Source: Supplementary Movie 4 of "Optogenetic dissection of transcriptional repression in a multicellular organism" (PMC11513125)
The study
The authors use light to change the nuclear level of Knirps, a zinc-finger repressor, in living Drosophila melanogaster embryos, and film transcription of a target reporter driven by the even-skipped (eve) stripe 4+6 enhancer.

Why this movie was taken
It is the step-perturbation experiment, in nuclear cycle 14. Endogenous Knirps carries a LlamaTag, which binds maternal EYFP (green, reports Knirps), and a LEXY domain, which exposes a nuclear export signal under blue light. MCP-mCherry (magenta) binds MS2 loops in nascent reporter RNA, so bright magenta spots mark actively transcribing eve 4+6 loci; MCP-mCherry also carries a nuclear localisation signal. Single panel, confocal z-stacks every 20 s. The printed clock runs from -14:00 to 08:00 min, with 0 the start of the blue light (458 nm); a "Light ON" label marks illumination. Scale bar 20 µm.

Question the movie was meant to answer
How do nuclear Knirps and the activity of eve 4+6 loci change over time before and after the blue light, and where in the field; does transcription respond to the light, and if so how soon?

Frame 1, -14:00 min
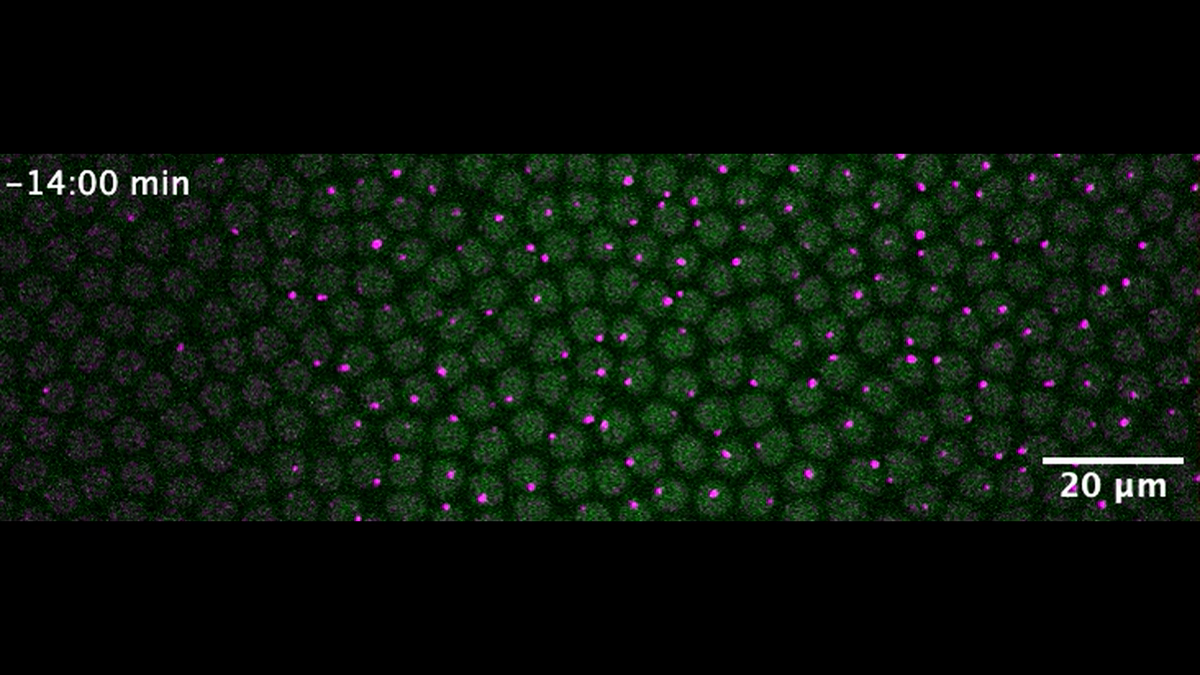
The field is a sheet of nuclei in the syncytial blastoderm, early in nuclear cycle 14, when gap-gene repressors sharpen the pair-rule stripes. Knirps is made in a broad abdominal band. It binds the eve 4+6 enhancer and silences it there, which normally leaves stripes 4 and 6 active on either side. Here, newly made Knirps captures maternal EYFP through its LlamaTag and carries it into nuclei, so nuclear EYFP above the cytoplasmic level reports repressor concentration. In the dark, LEXY's export signal stays hidden and Knirps remains nuclear. Blue light should expose the signal and drive export, testing whether loci already silenced need Knirps continuously and how fast they can restart.

At this moment Knirps is only modestly enriched in nuclei, most clearly in the middle of the field and fading toward both sides. Repression has not yet taken hold: MCP-mCherry marks bright nascent-RNA spots through the Knirps-containing middle as well as the flank near the scale bar. The opposite flank has few spots, although its nuclei contain MCP-mCherry, so the enhancer is probably inactive there for reasons other than Knirps, which is low. Faint or absent spots beside bright ones fit bursting or unequal start times, which one frame cannot separate.

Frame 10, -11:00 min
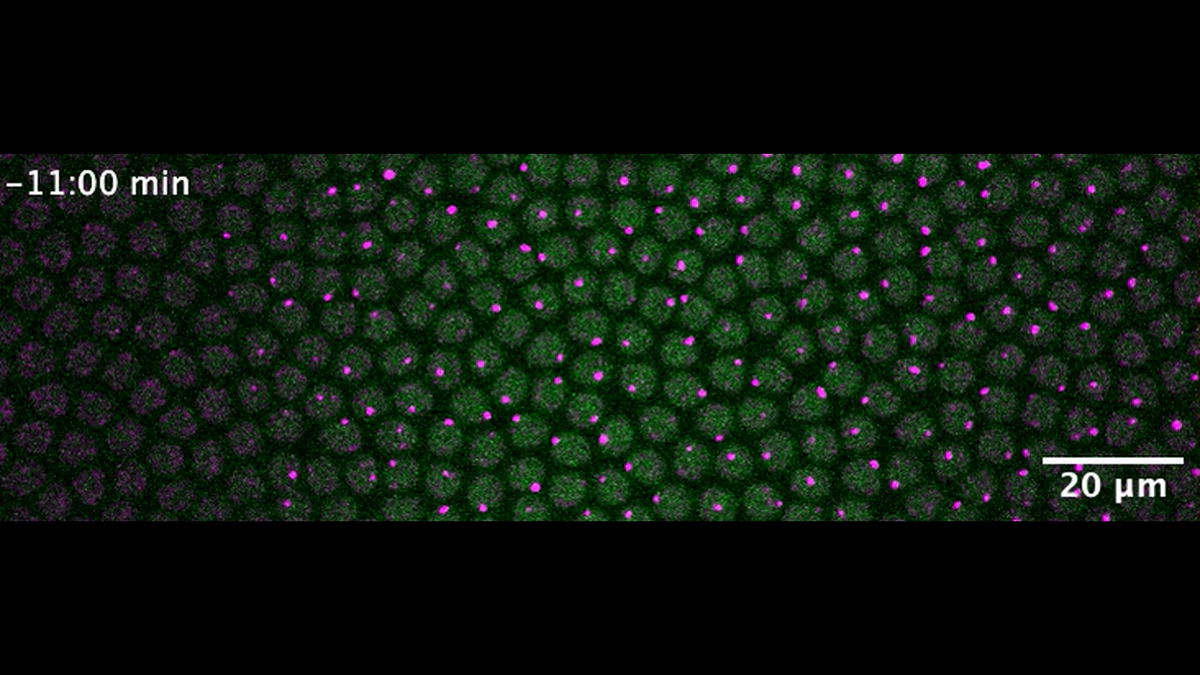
Transcription from the eve 4+6 loci is still building up, inside the Knirps band as well as on the scale-bar side, so repression has not visibly set in before any blue light. Loci with a clear MCP-mCherry spot rise from about two thirds to nearly nine tenths of the central nuclei. Most loci already firing can be followed in the same nuclei, and far more switch on or brighten than dim. Loci also join at the band's opposite shoulder, between the centre and the mostly silent flank. This shared upward direction fits loci starting at different times early in the cycle, with bursting on top. Coat protein also accumulates in the nuclei, so part of the brightening may be better labelling of the same RNA.

Nuclear EYFP in the centre rises by about a tenth while the cytoplasm hardly changes, consistent with newly made Knirps slowly accumulating and carrying EYFP inside. Knirps is probably still below the level needed to silence the enhancer, though a delay between its entry and its effect is also possible.

The far flank shows clearer diffuse MCP-mCherry but still few spots, so the coat protein is available there and the locus is mostly inactive.

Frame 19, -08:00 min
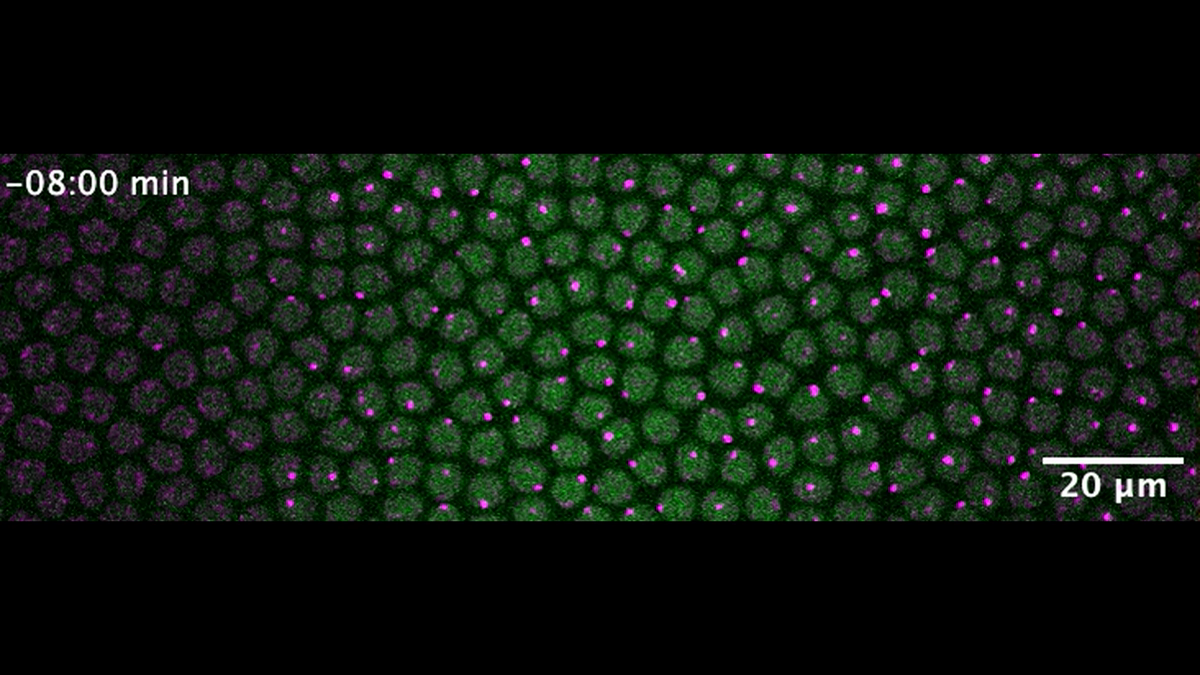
Knirps continues to build up in the nuclei of the abdominal band. EYFP now stands out more clearly from the surrounding cytoplasm there and falls off toward both flanks. The rise is gradual, as expected if newly translated Knirps keeps capturing EYFP and carrying it in, with no light to drive export.

Transcription in the band has not shut off, but it may be starting to weaken. Most loci followed in the middle keep an MCP-mCherry spot, yet several fade over these three minutes, including some in strongly Knirps-enriched nuclei. Others hold steady or brighten, even in neighbouring nuclei with similar EYFP. This could be the first sign of repression, with each locus probably silenced at its own time as Knirps rises, but bursting alone could still explain it. Nascent transcripts already on the gene would also keep a spot visible for a while after initiation falls.

Loci in the flank near the scale bar stay active where Knirps is lower, while the opposite flank remains mostly silent.

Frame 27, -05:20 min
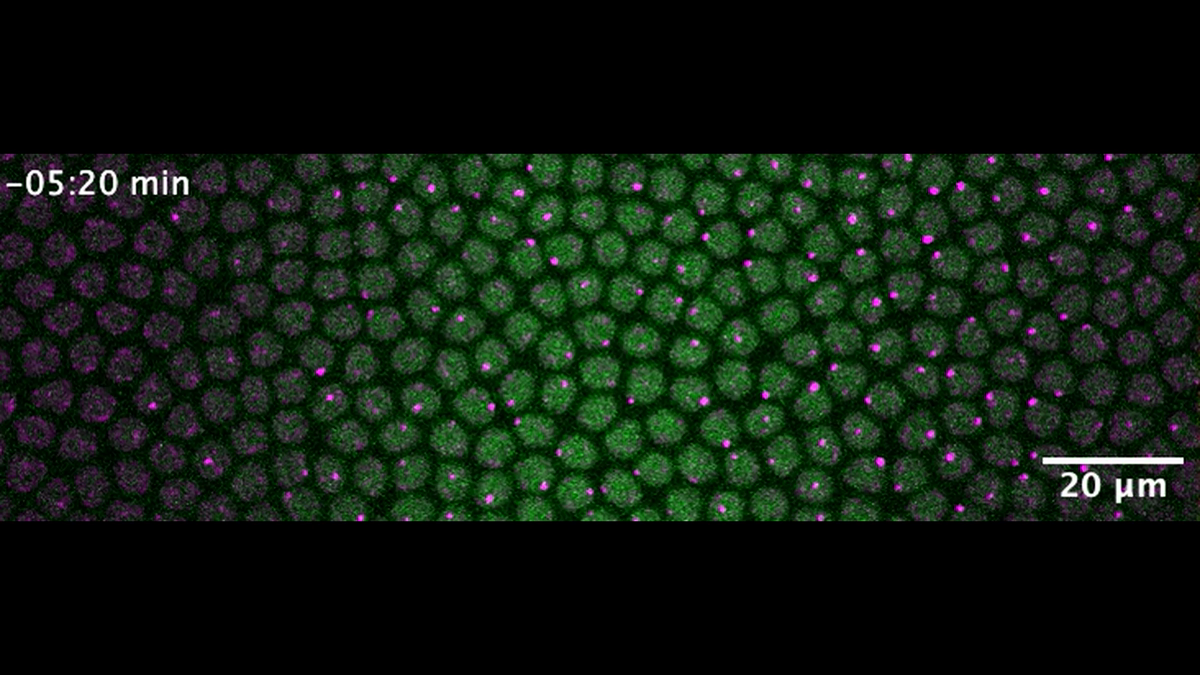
Silencing is probably beginning in the Knirps band, still in the dark. Knirps keeps accumulating: nuclear EYFP in the centre gains about another sixth, while many of the MCP-mCherry spots there shrink or vanish and few new ones replace them. This shared downward direction fits repression, but it is not yet specific to the band. About three fifths of the central nuclei still hold a clear spot, and loci also dim at the shoulder opposite the scale bar and most sharply at the scale-bar flank's outer edge, where Knirps is low. A weaker activator, or another repressor, may therefore contribute. Hunchback is one candidate, since it is known to demarcate the outer boundaries of stripes 4 and 6 [PMC4006794].

The central loci do not shut off together. Several strong ones fade to nothing, usually over one to two minutes, while neighbours in similarly Knirps-rich nuclei stay bright. Each locus probably stops initiating at its own moment, and its spot then decays as polymerases already on the gene finish and release their transcripts.

Bright loci persist on the inner part of the scale-bar flank, and the opposite flank stays mostly silent.

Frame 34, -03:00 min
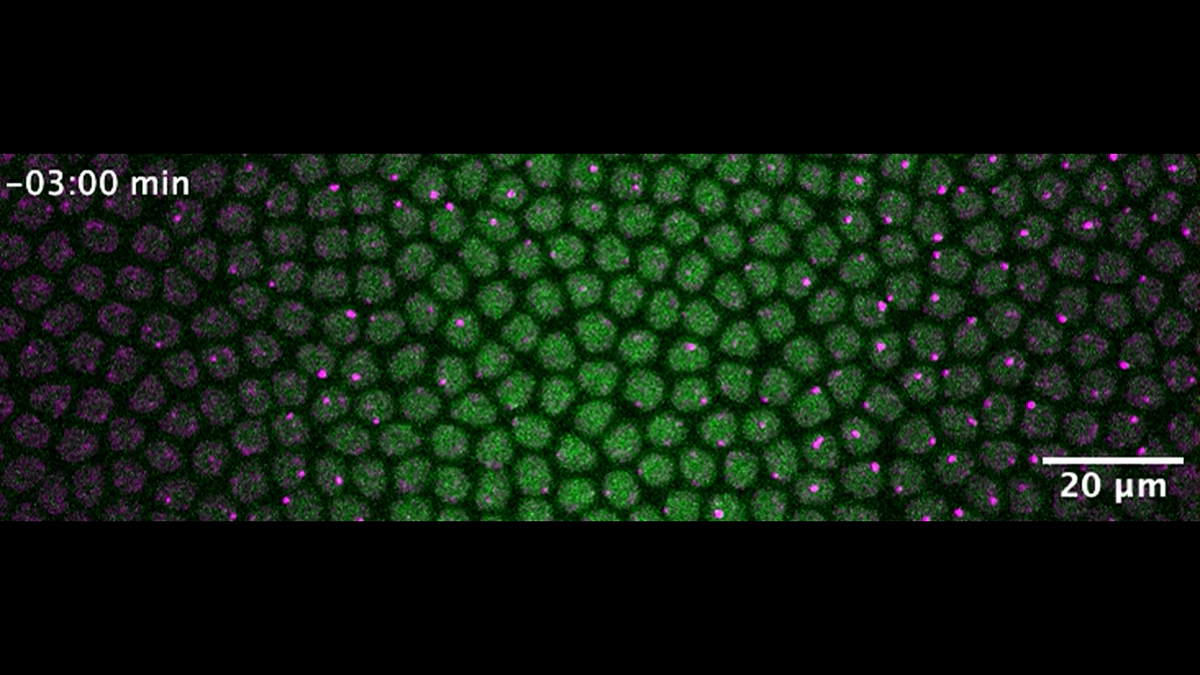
Silencing now spreads quickly through the Knirps band in the dark, but it is not finished. Nuclear EYFP in the centre has risen by about another tenth, and clear MCP-mCherry spots fall from about three fifths to one quarter of the central nuclei. Many others keep only a faint remnant. The loci that shut off usually dim over one to two minutes, probably as polymerases run off after initiation falls. The survivors include loci in Knirps-rich nuclei, and one that had gone dim brightens again at about -04:00 while its neighbours fade. Each locus thus probably switches off with some chance rather than at a sharp concentration threshold.

The drop is now strongest where Knirps is: the inner scale-bar flank keeps most of its spots, and a sparser group of loci stays active at the opposite shoulder, where Knirps falls off. This begins to resemble the two-stripe pattern and makes Knirps a better cause than a general decline. Beyond that shoulder, nuclei remain mostly silent. At the scale-bar flank's outer edge, loci that had dimmed fire again, so that loss was temporary.

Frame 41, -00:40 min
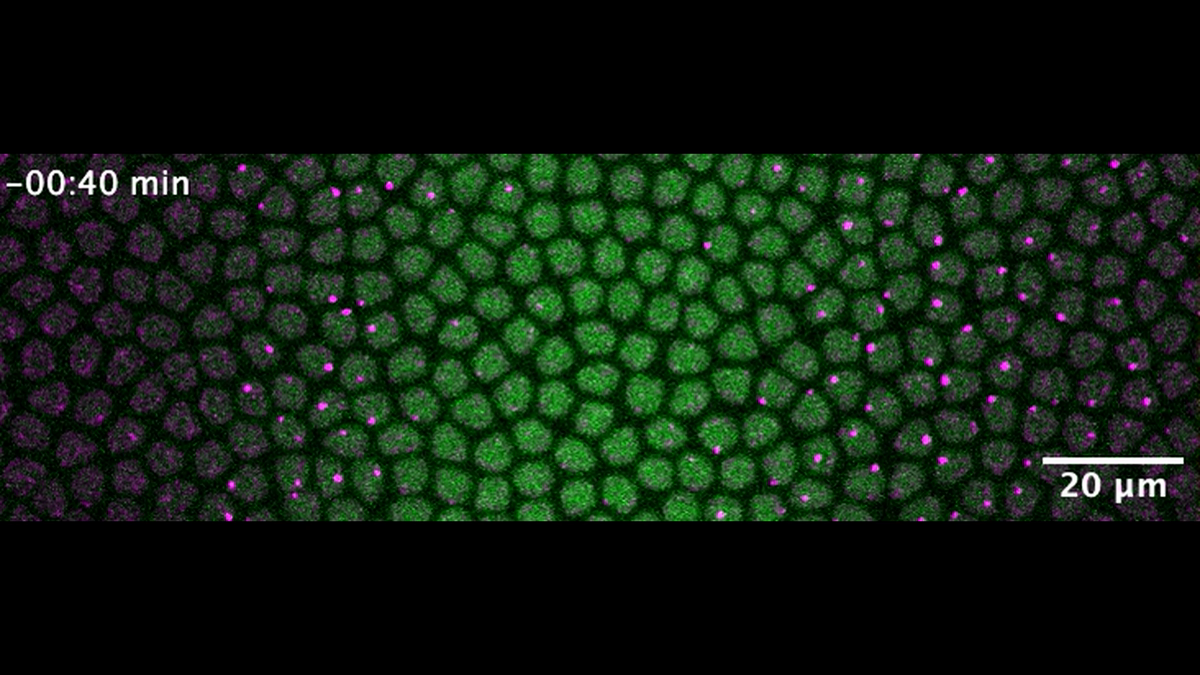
Knirps has now silenced nearly the whole centre of its band, giving a dark baseline just before the light: clear MCP-mCherry spots fall from about one quarter of the central nuclei to fewer than one in ten. Nuclear EYFP there has risen by about another tenth, the same pace as in the preceding minutes, so the last loci shut off while repressor is still building up. A bright holdout locus in a Knirps-rich nucleus, probably the escapee I noted earlier, keeps firing for about a minute, then dims and disappears over roughly the next 80 seconds. Its escape was therefore a delay rather than lasting resistance. Silencing is still not absolute: a few loci remain, including one bright locus inside the band toward the shoulder opposite the scale bar.

The two active domains are now better separated. At that shoulder, some inner loci fade while several on the Knirps-poor side brighten or switch on. Rising Knirps can explain the inner loss but not the outer gain, which probably reflects late activation or bursting. The scale-bar flank remains strongly active. Any broad return of spots across the silent centre after illumination should now stand out.

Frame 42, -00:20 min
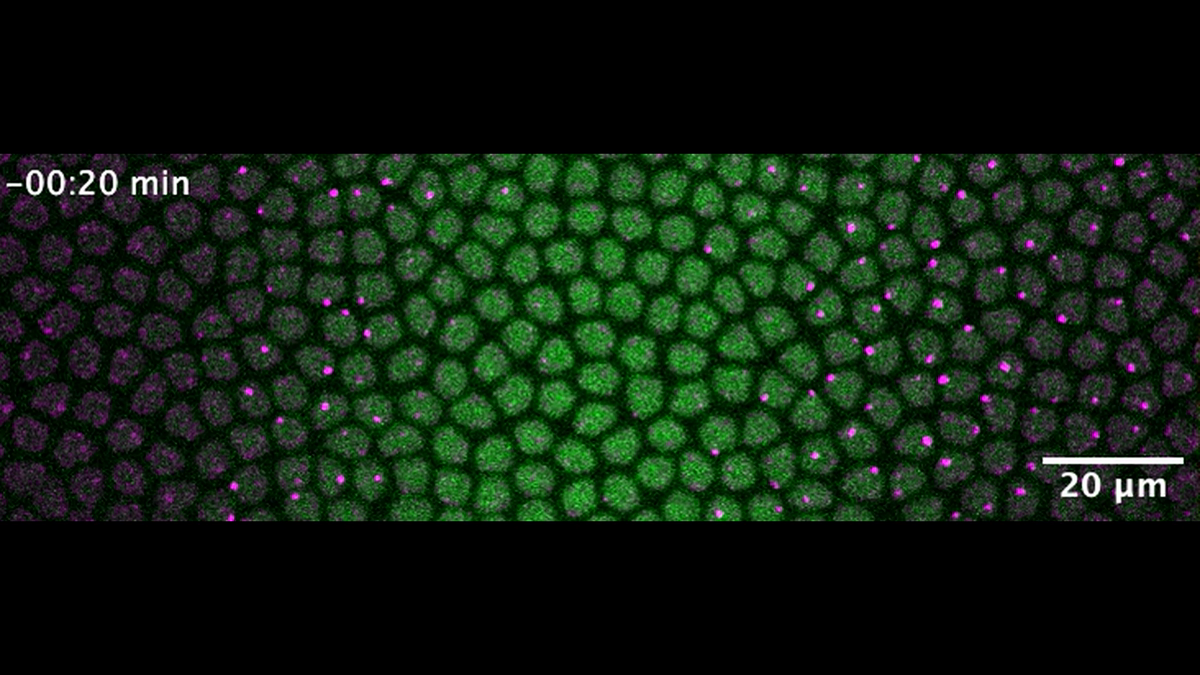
The system holds steady over these 20 seconds, the last dark moment before the light. Knirps stays concentrated in the central nuclei, with EYFP still well above the cytoplasm and no sign of early export. The eve 4+6 loci there remain silenced: faint MCP-mCherry specks come and go in a few nuclei, but none grows into a sustained spot, so they could be brief leaky initiation, last transcripts leaving the gene, or detection noise.

The few loci still firing at the edges of the silent zone, and nearly all those in the two flanking active domains, keep their spots. That persistence fits loci carrying several nascent transcripts at once, which do not clear within 20 seconds. Knirps and transcription therefore both start the light step from a near-steady state, so a fast, coordinated change after time zero would be hard to blame on the slow drift of the preceding minutes.

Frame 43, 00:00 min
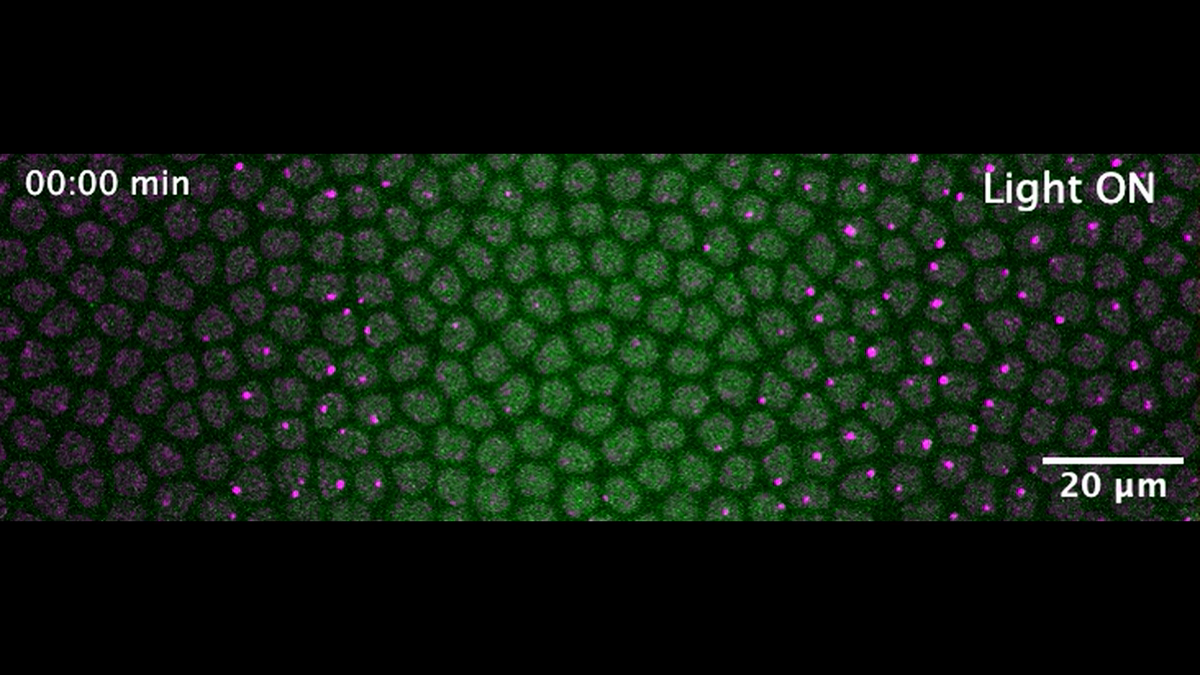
Blue light is already driving Knirps out of the nuclei. In this first illuminated frame, nuclear EYFP in the band drops by about a fifth, and its ratio to the surrounding cytoplasm falls from about 2.1 to 1.4, leaving only weak enrichment. The cytoplasm brightens at the same time. Some of that rise is general, because it also occurs in the Knirps-poor flank where nuclei brighten too, probably as blue light adds signal. In the darkest cytoplasm, however, the gain is about twice as large in the band, which with the nuclear loss points to redistribution rather than bleaching. Probably LEXY has exposed its export signal and exportin is carrying Knirps out with its bound EYFP. In the authors' separate light-pulse movie, nuclear EYFP recovers after the light ends, so export need not destroy the repressor. MCP-mCherry stays nuclear, so the nuclei have not generally become leaky. Export is visible within one 20 s imaging interval, far faster than the minutes of accumulation before it, but is not complete.

Transcription has not yet answered. Central eve 4+6 loci remain silent apart from faint, isolated specks, and the flanking domains keep most of their spots. A lag is expected: remaining Knirps must leave the enhancer, and polymerases must then initiate and transcribe MS2 loops before a spot can form.

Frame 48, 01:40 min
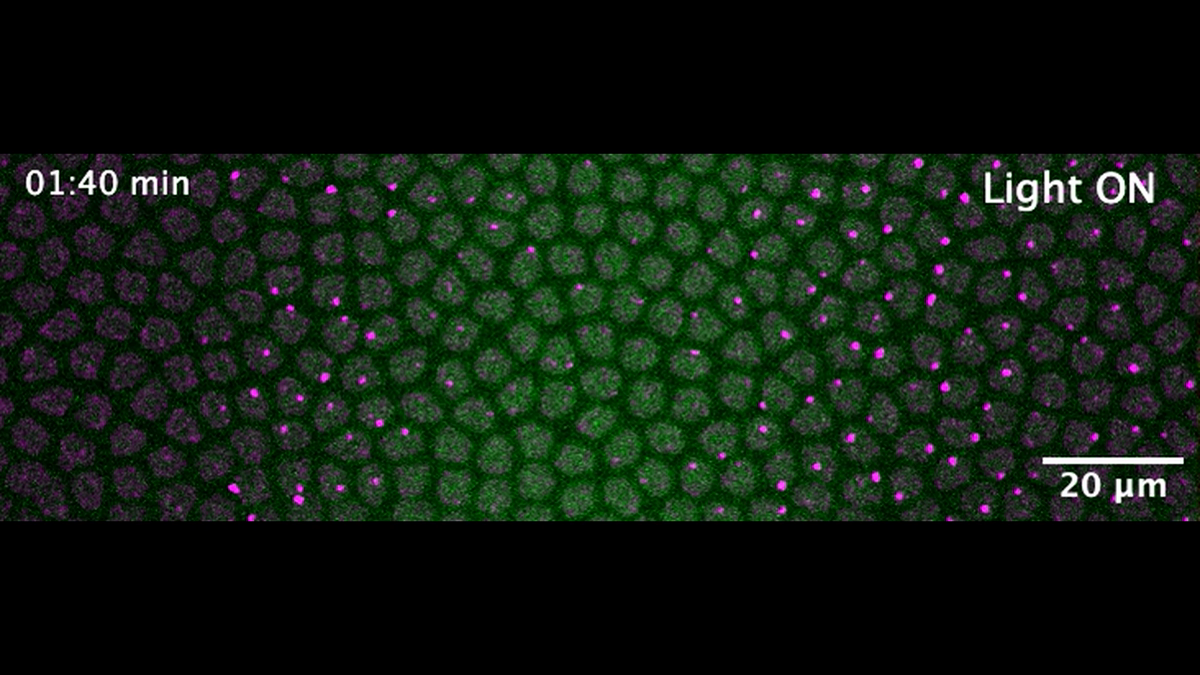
The silenced eve 4+6 loci are beginning to restart, which supports the idea that repression needs Knirps to stay in the nucleus. Export had already reached its balance in the first illuminated frame. Nuclear EYFP in the band falls by about another tenth over the first minute or so, but the cytoplasm falls in step and their ratio stays near 1.4. The flanks fade a little too, so this later loss is more likely fading signal than further export.

Transcription lags behind. For about a minute the centre shows mostly unsustained specks. On the scale-bar shoulder of the band a handful of loci come on sooner, between 20 s and one minute. Less Knirps had to clear there, but one locus started before the light, so bursting may contribute. From 01:20, small MCP-mCherry spots appear in several formerly dark central nuclei. By 01:40 about a fifth of the centre has a clear spot, and growth over successive frames fits polymerases loading onto the gene better than noise. The restart is patchy, scattered through the centre as well as the margins, and most central nuclei are still dark.

A bright locus inside the band fades meanwhile, so bursting continues. Part of the lag is probably the time needed to initiate and transcribe detectable MS2 loops.

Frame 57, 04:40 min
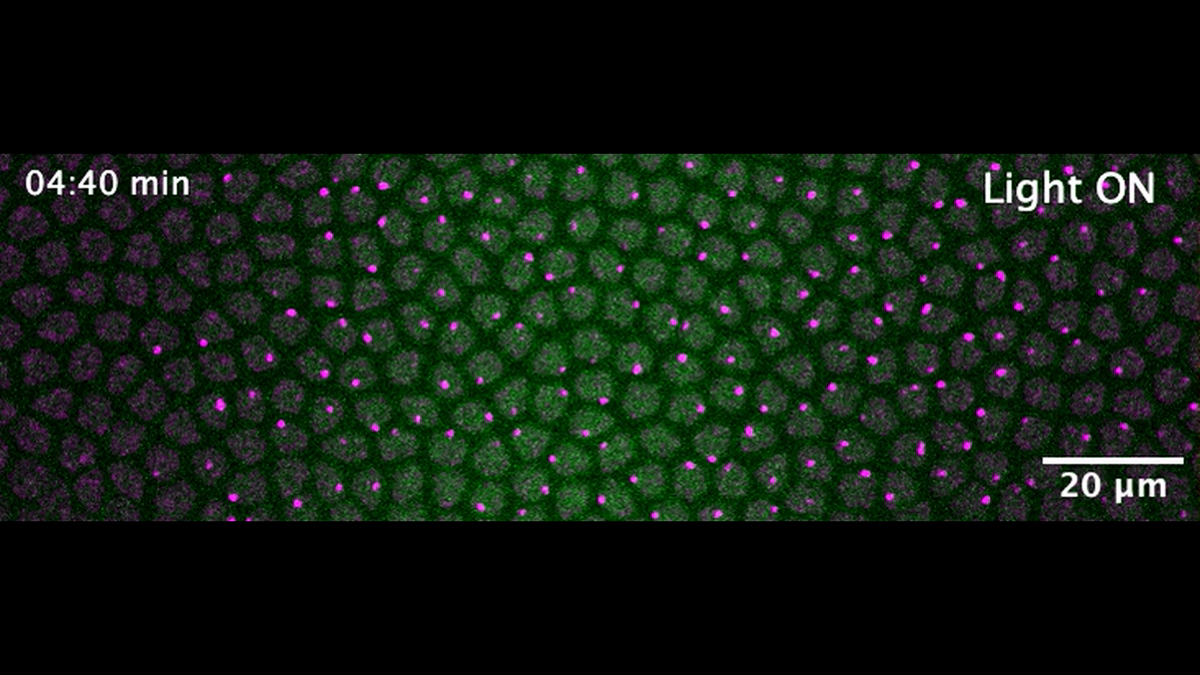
The eve 4+6 loci have reactivated across almost the entire Knirps band, so silencing is rapidly reversible. Clear MCP-mCherry spots are present in about a third of the central nuclei at 02:00, half at 02:40 and about 70% by 03:40; after that the count climbs slowly. Individual loci grow from faint to bright in about 40–60 s, then usually hold their signal, as expected when initiation resumes and polymerases fill the gene.

Half of the restarts fall between about 110 s and 200 s after light onset, with no clear order across the centre, which suggests each locus restarts with some chance. Many central spots now rival those in the flanks, arguing against a lasting silenced state. Nuclear EYFP barely changes meanwhile. Its level is close to that at about -08:00, when most central loci were also firing, so the residual Knirps is probably too dilute to repress fully.

The gap between the two active domains has closed. A few flanking loci dim, consistent with bursting, while the far opposite flank stays mostly silent, supporting a Knirps-independent cause there.

